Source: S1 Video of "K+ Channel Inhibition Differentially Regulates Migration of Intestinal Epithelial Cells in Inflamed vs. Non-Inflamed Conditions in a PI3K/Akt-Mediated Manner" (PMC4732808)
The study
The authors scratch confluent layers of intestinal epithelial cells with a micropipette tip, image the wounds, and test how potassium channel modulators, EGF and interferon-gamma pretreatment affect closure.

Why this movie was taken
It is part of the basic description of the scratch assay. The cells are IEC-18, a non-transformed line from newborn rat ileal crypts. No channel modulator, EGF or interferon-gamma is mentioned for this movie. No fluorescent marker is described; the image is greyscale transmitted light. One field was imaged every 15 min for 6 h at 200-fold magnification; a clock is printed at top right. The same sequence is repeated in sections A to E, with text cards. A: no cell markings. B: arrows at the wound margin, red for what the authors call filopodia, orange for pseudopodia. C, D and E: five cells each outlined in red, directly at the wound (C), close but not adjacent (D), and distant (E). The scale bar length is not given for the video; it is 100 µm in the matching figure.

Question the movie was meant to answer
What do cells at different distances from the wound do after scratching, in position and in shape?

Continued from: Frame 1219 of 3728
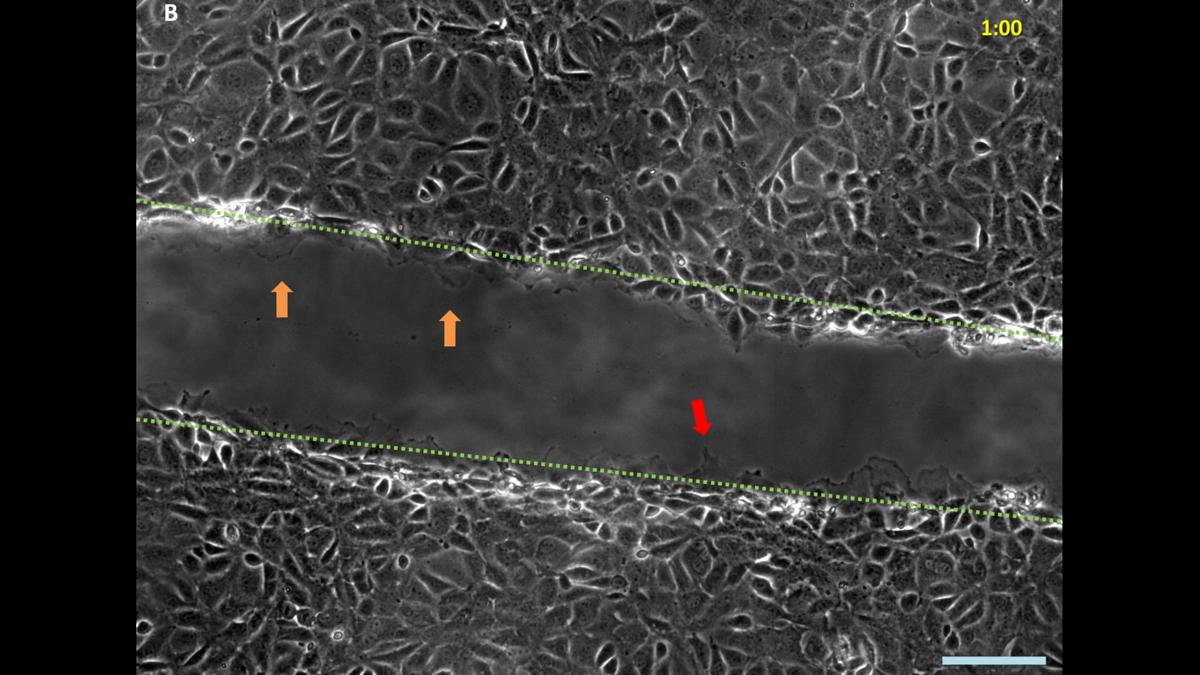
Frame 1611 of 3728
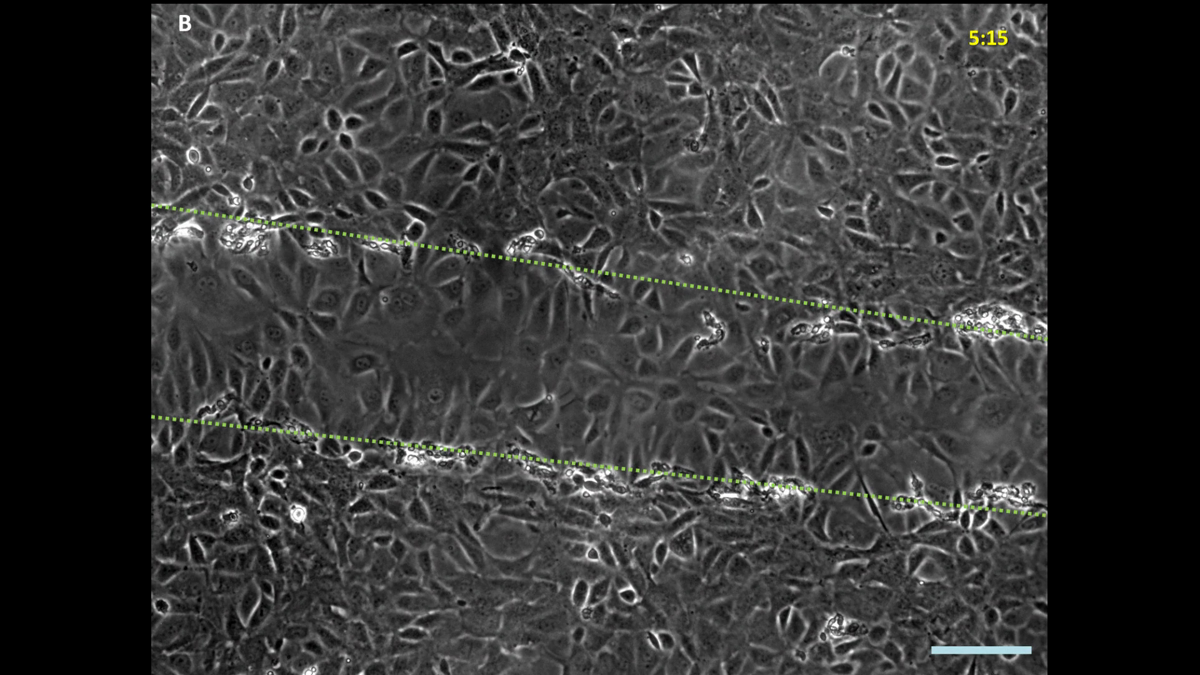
The pseudopodia turn out to be the forward parts of crawling cells. Nuclei begin entering the marked lamellae by 1:30; by 3:00 many lie about 30 to 50 µm inside the gap, with thin edge still ahead of them, if the bar is 100 µm. Between 1:00 and 3:45 the faster edges gain about 50 to 60 µm, roughly 0.3 to 0.4 µm per minute, which suits advance limited by adhesion turnover and hauling of cell bodies. Fronts meet in places between 4:00 and 4:30. One long, narrow process on the lower margin persists from about 2:15 to 3:45, then is no longer distinct as broader neighbours fill in around it, so a spike is not needed to lead closure.

Cells following the fronts stretch across the wound. Behind one part of the lower margin, two smooth patches with bright borders open between about 1:30 and 3:00 and grow to about 40 µm, separated by one long, thin cell. They are either breaks in the sheet or cells stretched very thin, and either would suggest that cells moving forward pull on those behind. The bright rim breaks into clumps that cells pass between; most stay near the original margin. One lies inside the gap, but it appears there abruptly between 1:45 and 2:00 and then hardly moves, so it is more likely a loose strand that settled than one carried in by moving cells.

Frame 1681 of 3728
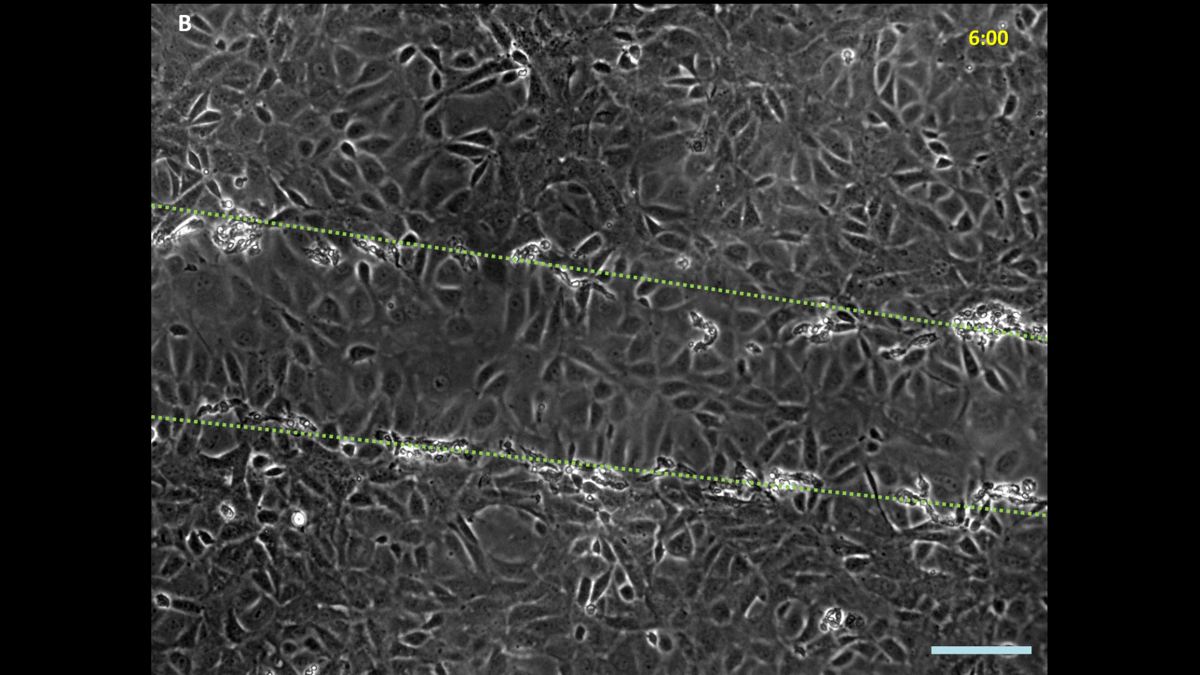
The sheet is now redistributing cell bodies under cover that has already largely formed. From 5:15 to 6:00, several nuclei move deeper into the former gap, mainly by about 8 to 15 µm if the bar is 100 µm, or roughly 0.2 to 0.3 µm per minute. This is no faster than the earlier edge advance, as expected if cells now have little free substrate ahead. A smooth, nucleus-poor stretch persists in the middle; it is probably thin, abutting or overlapping lamellae, because faint curved edges cross it at first and become hard to trace, but small bare patches cannot be excluded.

Near the meeting line some cells lie along or oblique to it, while those nearer the old margins still point across, so forward polarity is probably relaxing first where the fronts met. Clumps barely move as cells pass. Far behind, cells rearrange individually without a common alignment, yet both sheets also creep toward the wound, by roughly 0.05 µm per minute 100 to 150 µm back. That is several times slower than the cells in the former gap, as expected if pull or signal from the front has reached these rows but is weak there.

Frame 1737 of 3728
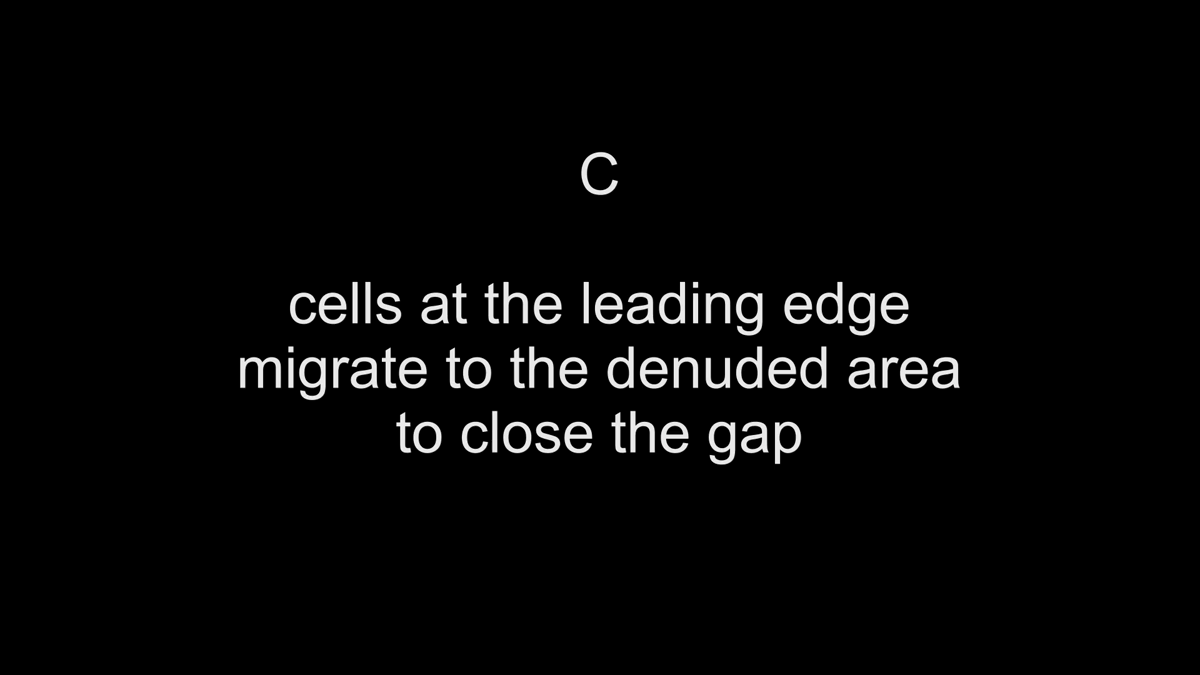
The sheet is only held at 6:00 before a title card replaces it, so this interval adds nothing about its behaviour after 6:00. The card introduces section C with the authors' claim that leading-edge cells migrate into the denuded area. The movie so far supports this for the front as a whole, since lamellae spread first and nucleated bodies followed, but it has not yet tracked five chosen cells.

Outlining single margin cells can separate two ways of covering the gap. A crawling cell should bring its nucleus and rear edge forward, whereas a cell that only spreads should keep its rear in place and enlarge or stretch. The outlines may also show whether neighbours keep contact or exchange places, although phase contrast cannot measure the junctions or pulling forces behind either outcome. Five selected cells can illustrate these behaviours but not show how common they are.

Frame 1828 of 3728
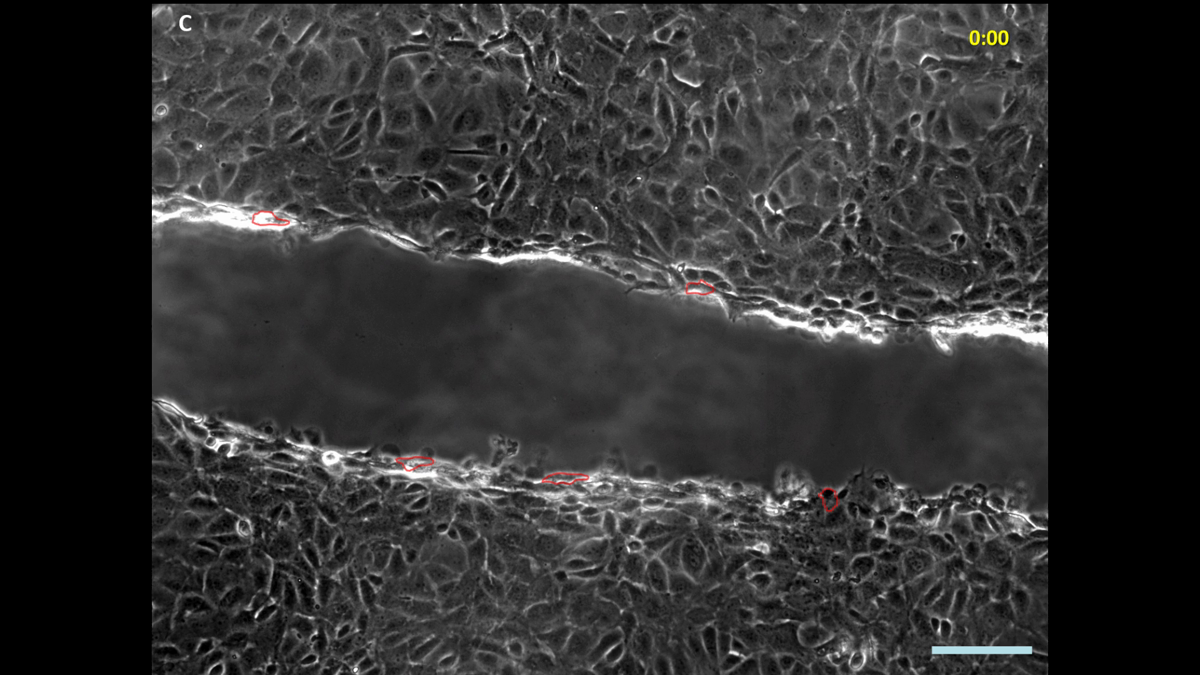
The five outlined margin cells are at their starting state, because section C returns to 0:00 and repair has not yet begun. Two belong to the upper sheet and three to the lower. Four lie lengthwise along the cut, roughly 30 to 45 µm long and 10 to 15 µm across if the bar is 100 µm, while the fifth, on the lower margin, is compact and stands steeply to it. Compression by the tip probably shaped the four, though recoil of the cut sheet could contribute.

These cells are therefore probably thick and narrow, with membrane and volume in reserve. Much of any early gain in outlined area could come from flattening rather than crawling, so movement of the nucleus and rear edge will be the better test of migration. To extend into the gap, the four must also widen or turn their long axes across the cut. The phase halo makes starting area uncertain, especially for the upper cell within the brightest rim.

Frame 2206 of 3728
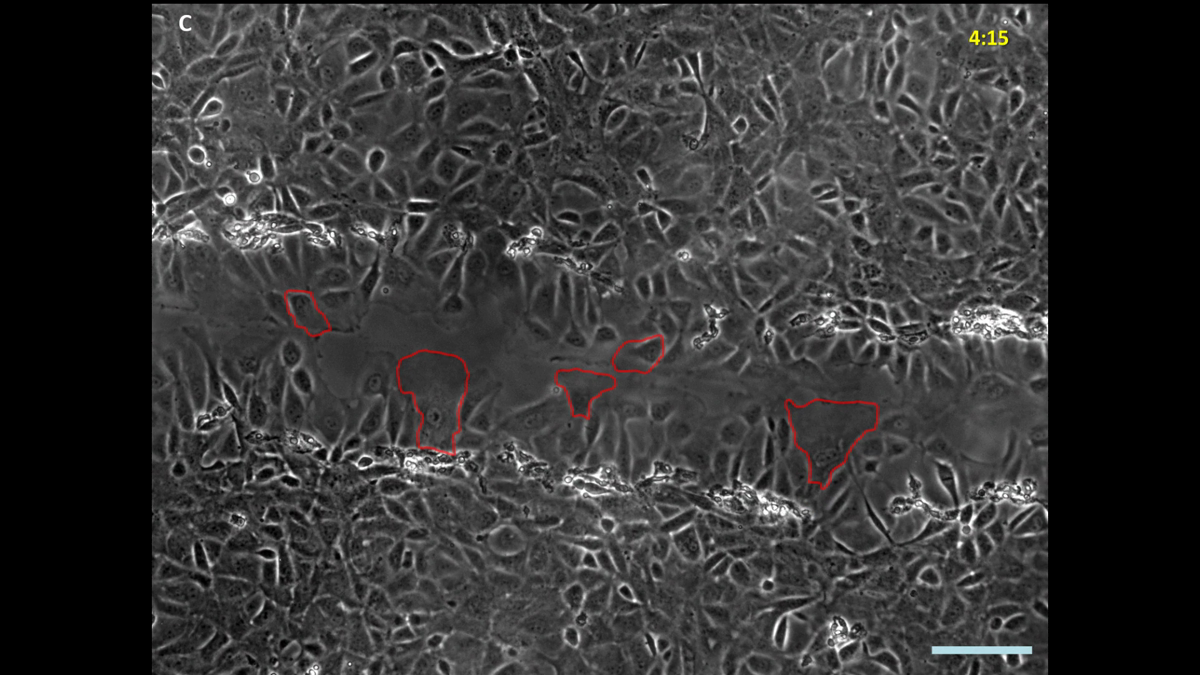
The margin cells close the gap by mixing spreading and crawling, so my either/or test was too sharp. All five first flatten and widen with their rears still near the cut; then their paths diverge. Both upper cells and the middle lower cell pull their rears clear of the margin, advancing about 75 to 90 µm by 4:15 if the bar is 100 µm, while other nucleated cells occupy the space behind. The left lower cell keeps its rear near the margin, yet stretches to about 100 µm and its nucleus moves forward. The compact lower cell stays the smallest of the five until 2:00, expands into a broad fan by 3:30, and only then draws in its tail. That order suggests Rac-driven protrusion first, then myosin-driven rear release, with adhesion strength probably setting the delay.

After 3:30 the right upper cell gains almost no further depth; it moves about 30 µm along the wound, toward the middle lower cell of the opposing front, so contact or guidance by neighbours may be redirecting it. Outlines across thin or overlapping lamellae make exact areas uncertain.

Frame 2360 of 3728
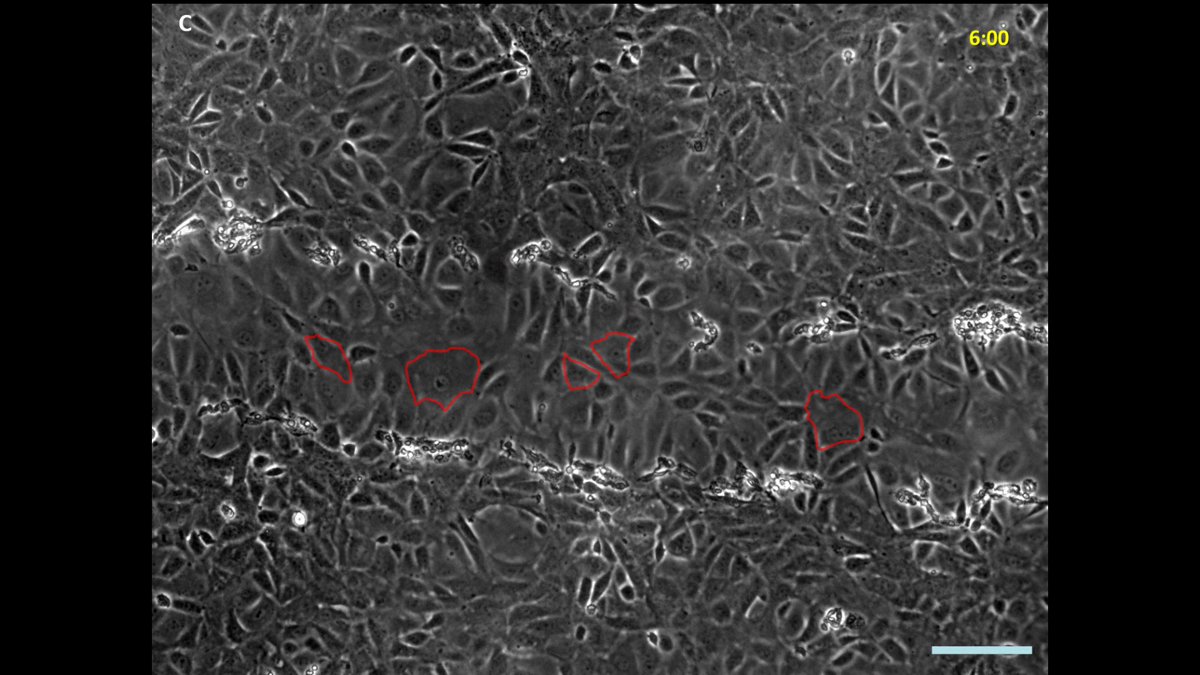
Margin cells now finish closure by bringing up their rears and compacting beside new neighbours. The left lower cell, which I set apart as keeping its rear at the margin, was only delayed. Its nucleus moves forward about 25 µm by 5:30 if the bar is 100 µm, while its tail still holds. The tail then shortens by 20 µm or more by 5:45, and the stretched cell becomes a compact polygon with its front almost unmoved. That fits myosin tension building until rear adhesions give way, rather than new protrusion.

The right lower fan narrows mainly between 4:45 and 5:00, and both it and the middle lower cell end smaller. Contact-suppressed protrusion and crowding by incoming cells probably contribute, though hidden overlap could exaggerate the shrinkage. The middle lower and right upper cells, from opposite margins, end almost touching, but junctions cannot be resolved. The left upper cell still advances about 45 µm, so migration does not stop everywhere at once.

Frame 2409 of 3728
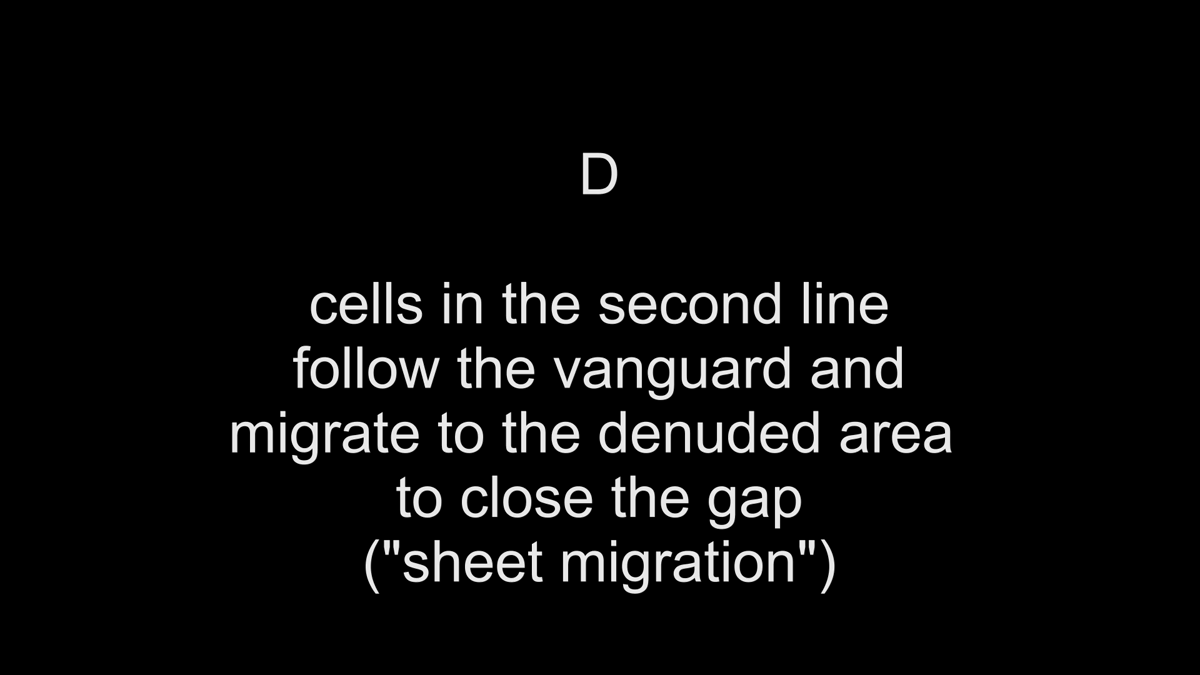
The sheet is only held at 6:00 before a title card replaces it, so its behaviour stands as last described. The card introduces section D with the authors' claim that second-line cells follow the vanguard into the denuded area as "sheet migration". Earlier sections already support following, since nucleated cells filled the space behind the advancing margin cells and passed between the bright clumps, but no cell starting behind the edge has yet been tracked.

Followers could be pulled through cadherin junctions, crawl into space that leaders vacate, or both. In other epithelia, submarginal cells extend cryptic lamellipodia beneath their neighbours, so they need not be passive cargo. If movement spreads backward from the edge, second-line cells should start later than margin cells and stretch toward the gap. Keeping the same neighbours would favour coherent sheet movement, whereas overtaking would suggest looser streaming; outlines alone cannot measure the forces.

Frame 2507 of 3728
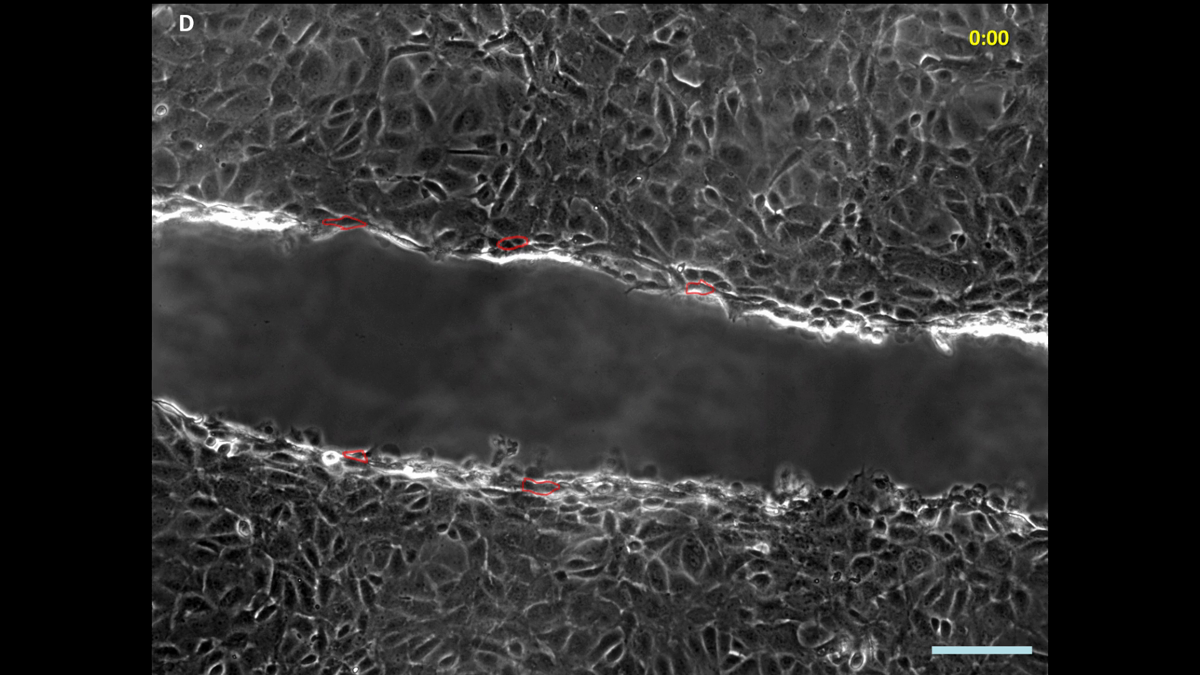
The second-line cells are at their starting state, because section D returns to 0:00 and repair has not begun. Three lie in the upper sheet and two in the lower, mostly stretched along the cut and about 25 to 45 µm long by 10 to 15 µm across if the bar is 100 µm. They resemble the margin cells of section C, so the tip's compression, or recoil of the sheet, probably deformed more than the first row. These followers may therefore also gain area by flattening, before any pull from leaders.

Their rank is not equally secure. The middle upper and right lower cells have rim material between them and the gap, but the left upper cell lies almost at open substrate, and the bright halo could hide narrow cells in front of it. The right upper outline is more doubtful still: at 0:00 it is the same outline, on the same bright body, that section C used for a margin cell. Two rows probably overlap or are unresolved there, so its starting position and shape cannot define a second-line cell. The left lower cell abuts a bright, rounded body, probably a damaged cell that it may have to pass.

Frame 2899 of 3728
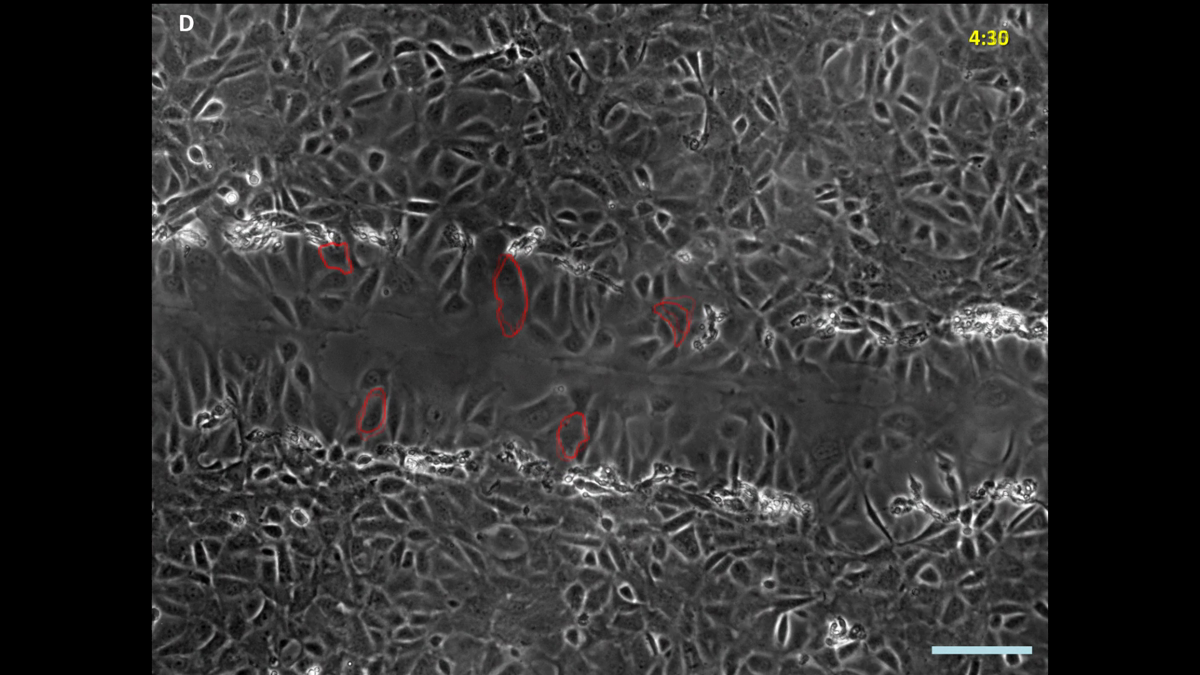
Second-line cells now follow the margin cells into the gap, but later. By 4:30 the five outlined cells have advanced about 35 to 55 µm toward it if the bar is 100 µm, against 65 to 90 µm for the five margin cells by 4:15. The middle upper cell flattens by 0:45 without advancing much, probably as compression is relieved. The lower-left cell stays small until about 1:45 and in place until about 2:15, while lamellae and then nuclei extend ahead of it; it then enlarges and moves. That order suits a response spreading backward as leaders pull and free space.

Three cells turn from along the cut to across it. The middle upper cell reaches about 80 µm, its front advancing far more than its rear, so pulling alone or its own hidden lamellipodium could explain it. The left upper cell, whose rank I doubted, stays behind nucleated cells and compacts after 3:45, so it behaves as a follower. So does the right upper cell: from 0:15 it is outlined behind the margin cell with which it shared a starting outline, and by 4:00 it has advanced only about 18 µm against that cell's 76 µm. Rank is looser for the middle upper cell, whose tip nears the meeting line.

